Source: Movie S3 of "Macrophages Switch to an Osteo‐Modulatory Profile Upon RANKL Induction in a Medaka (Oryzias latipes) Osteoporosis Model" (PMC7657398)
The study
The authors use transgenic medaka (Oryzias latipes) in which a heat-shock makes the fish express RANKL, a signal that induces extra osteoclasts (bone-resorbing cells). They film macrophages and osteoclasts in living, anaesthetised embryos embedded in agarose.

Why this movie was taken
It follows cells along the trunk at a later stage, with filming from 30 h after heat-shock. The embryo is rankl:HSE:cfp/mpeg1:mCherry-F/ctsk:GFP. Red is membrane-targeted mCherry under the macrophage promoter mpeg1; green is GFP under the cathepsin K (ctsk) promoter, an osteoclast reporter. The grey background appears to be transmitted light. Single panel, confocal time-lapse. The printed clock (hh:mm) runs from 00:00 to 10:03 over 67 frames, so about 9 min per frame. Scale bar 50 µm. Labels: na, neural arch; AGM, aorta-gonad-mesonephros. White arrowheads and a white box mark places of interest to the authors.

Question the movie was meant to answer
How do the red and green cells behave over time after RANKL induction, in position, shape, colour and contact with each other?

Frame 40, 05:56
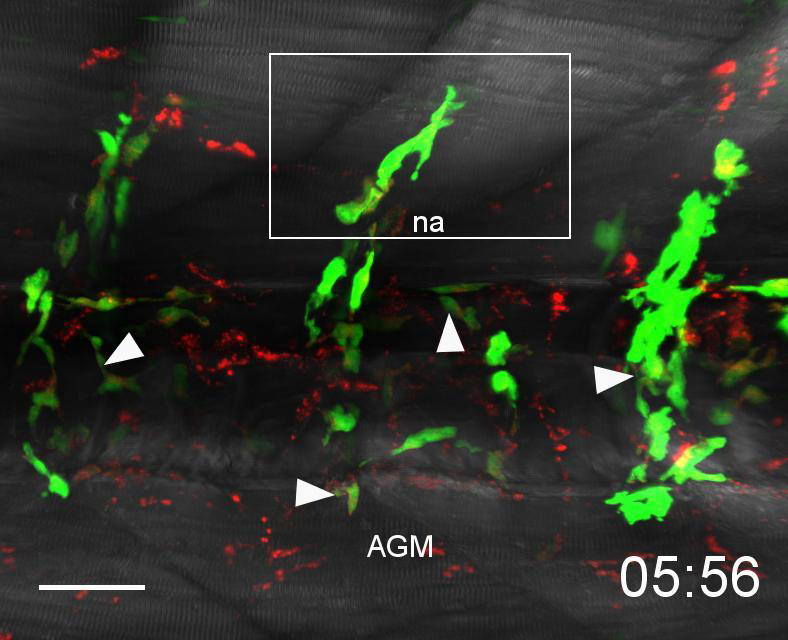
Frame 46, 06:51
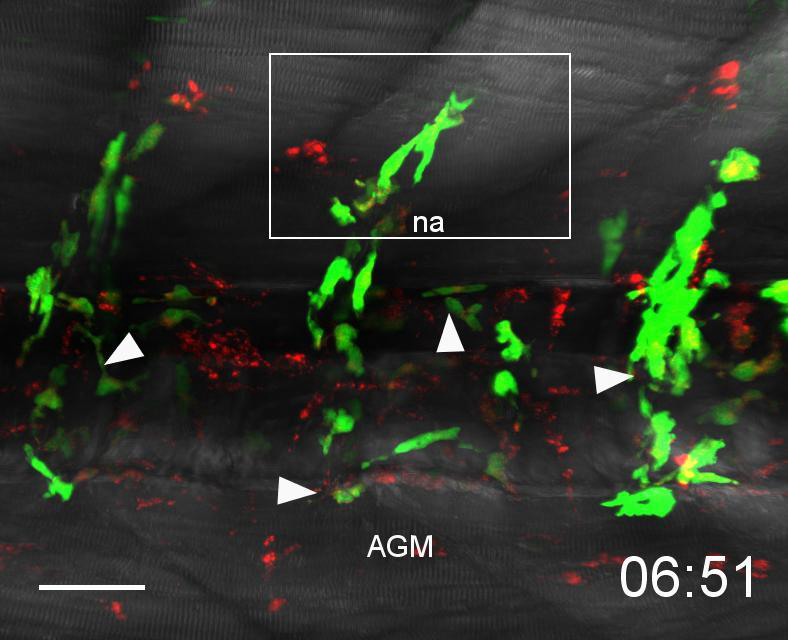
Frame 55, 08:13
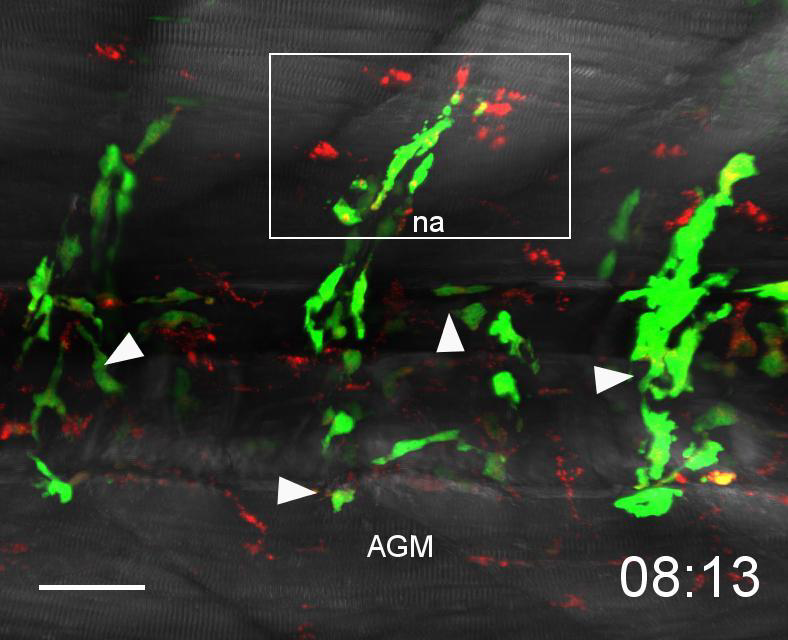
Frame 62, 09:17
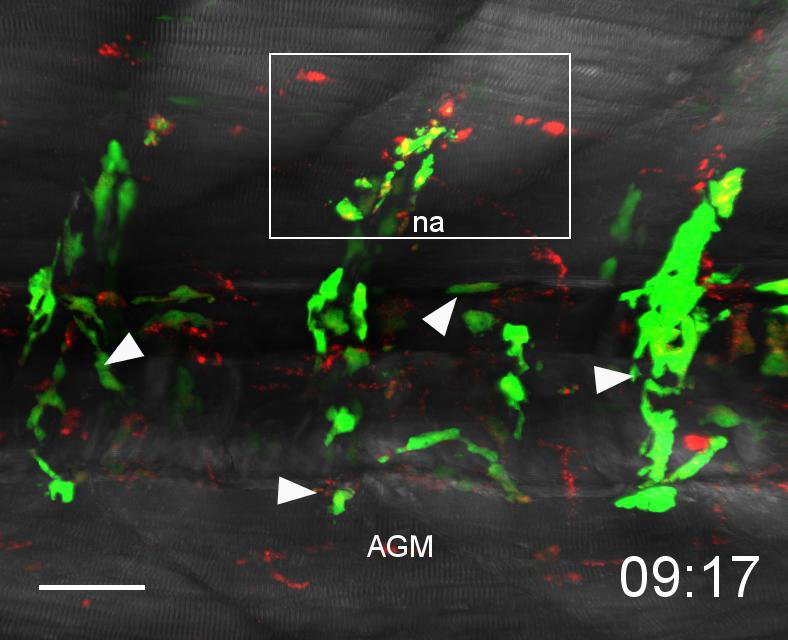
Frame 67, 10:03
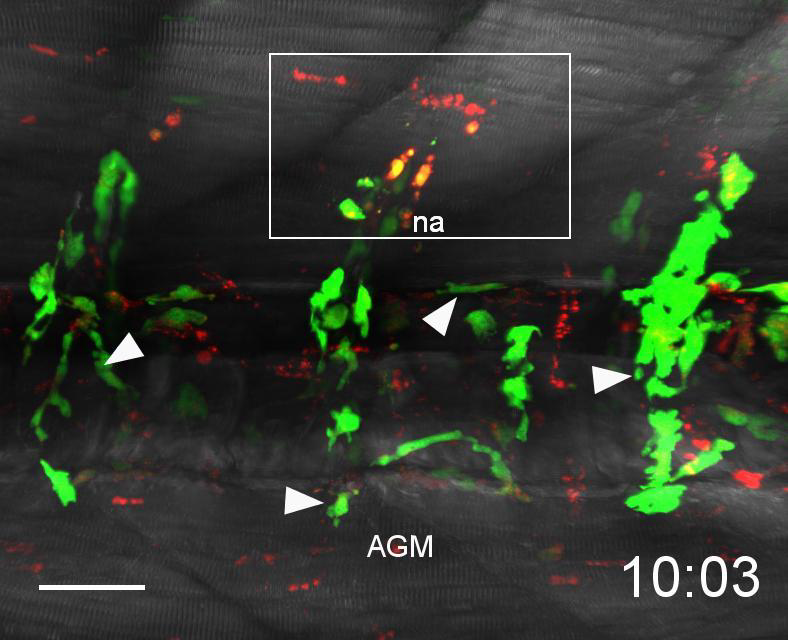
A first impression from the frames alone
Osteoclasts break into beads before any visible macrophage contact, then are cleared. Seen: a GFP bead separates from the boxed arch tip at about 07:18 and the tip is beaded by 07:55, while mCherry cells touch it only around 08:13. At the far arch the cell is beaded at 08:31 and a separate mCherry cell appears beside it at about 08:50. By 10:03 both sites hold compact mixed or mCherry-rich bodies. Inference: the osteoclasts die or shed fragments first and macrophages then clear them. Phototoxicity, or dim macrophage processes below detection, could also explain the order.

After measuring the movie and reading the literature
Dying bone-eating cells break up, macrophages clear them
In living medaka embryos, four of four bone-resorbing cells followed to their end lost their green signal into red or mixed bodies among macrophages, as the source paper already reports, but in none of the four can an earlier touch by a macrophage be ruled out.

The tests that would settle this finding are missing or went against it. No death reporter marks these cells, no low-light repeat exists among the movies, and the macrophage-depleted embryo forms no osteoclasts to watch. The one test that could be run, whether the cells were untouched by macrophages before they beaded, gave no clear case in four.

What is real is the break-up and clearance. Four osteoclasts chosen because they die, three here and one in Movie S4, all end as red or mixed bodies. At the boxed arch, small green beads lie beside the cell at frames 49-52; red macrophages, 11-19 um from its tip then, touch it at frame 53, clock 07:55, earlier than first reported. Green area then falls from 1,898 to 400 px and the red/green ratio rises from 0.15 to 1.41. At the far arch a smooth spindle becomes a blebbed ball between frames 56 and 57, a separate macrophage is beside it at 59, and red-rich bodies remain. So two of four cells bead or bleb while no macrophage is visibly attached.

The wider claim fails. Macrophages lay on or beside the far-arch cell at frames 36-46 and left about 1.5 hours before blebbing. A red focus sat on its tip until the frame before. Dim red also abutted the boxed cell's lower limb hours earlier. My fragment count at the boxed tip rises clearly only after contact. In Movie S4 separate beads follow renewed contact, and a third cell here rounds up as a macrophage process reaches it. Movies S2, S5 and S6 cannot test the order.

The best explanation is ordinary apoptosis followed by clearance. Loss of green argues against fission into live daughters. What triggers death, and whether macrophages or light contribute, is untested. One embryo supplies three of the four cells, sampled every nine minutes in a flattened, compressed projection.

The source paper already reports this. The movie legend names phagocytosis of apoptotic osteoclasts, the text dates the first deaths to 35 hours after heat-shock, Figure S2A shows the boxed event with beads before contact, and Figure S2B shows cleaved caspase-3. The nearest other paper opened, on mouse bone, shows fragments and then macrophage influx after laser killing. Only a timing detail and a second example are left, so interest is low.

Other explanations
1. Macrophage contact triggers or hastens death, about 10%. For: earlier far-arch contact, red tip focus until one frame before blebbing, contact before beads in S4. Against: about 1.5 h without a bright macrophage attached before far-arch blebbing; large arch osteoclasts in S4 are touched repeatedly and persist, not counted.
2. Imaging damage as the trigger of apoptosis, about 15% (overlaps the main explanation). For: deaths come late in a 10-h run. Against: whole-field GFP area rises from 19,058 to 31,982 px, so no general loss; caspase-3 in sections. No low-light control found.
3. Fission into live daughters, about 3%. Against: GFP area is lost and pieces turn red, whereas fission conserves volume in PMC7938889.
4. Dim or out-of-plane processes already touching at beading, about 25% for the boxed arch. Nothing visible at 2.5x red gain, but compression hides weak red.
5. The osteoclast's own retained mCherry, minor. For: the far-arch cell has red foci before death. Against: separate red cells arrive.

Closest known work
PMC7657398 (source, opened by passages): same event, figure and interpretation; the order is visible in Fig S2A but not stated. PMC7938889 (opened by passages): laser-induced apoptosis of mouse osteoclasts gives round fragments that disappear with macrophage influx; same sequence, but death was induced by light. PMC4770141 (opened by passages): medaka osteoclast imaging; apoptosis only as bisphosphonate background in passages returned. Abstracts only: PMC7801485 and PMC7295057 (osteoclast apoptotic bodies), PMC7612538 (apoptosis then macrophage clearance in Drosophila). Left as new: only the frame-by-frame timing and the far-arch example.

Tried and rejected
Whole-box colour totals: too coarse to time contact. Fragment counts did not separate early beads from normal branch tips. Small-peak counts were noisy (14-23 before frame 53, 20-28 at 53-59). Loose red thresholds pick up dim red and the cell's own mCherry, so contact calls rest on thresholds plus images. Fission rejected because GFP is lost. S2, S5 and S6 cannot serve as negative controls.

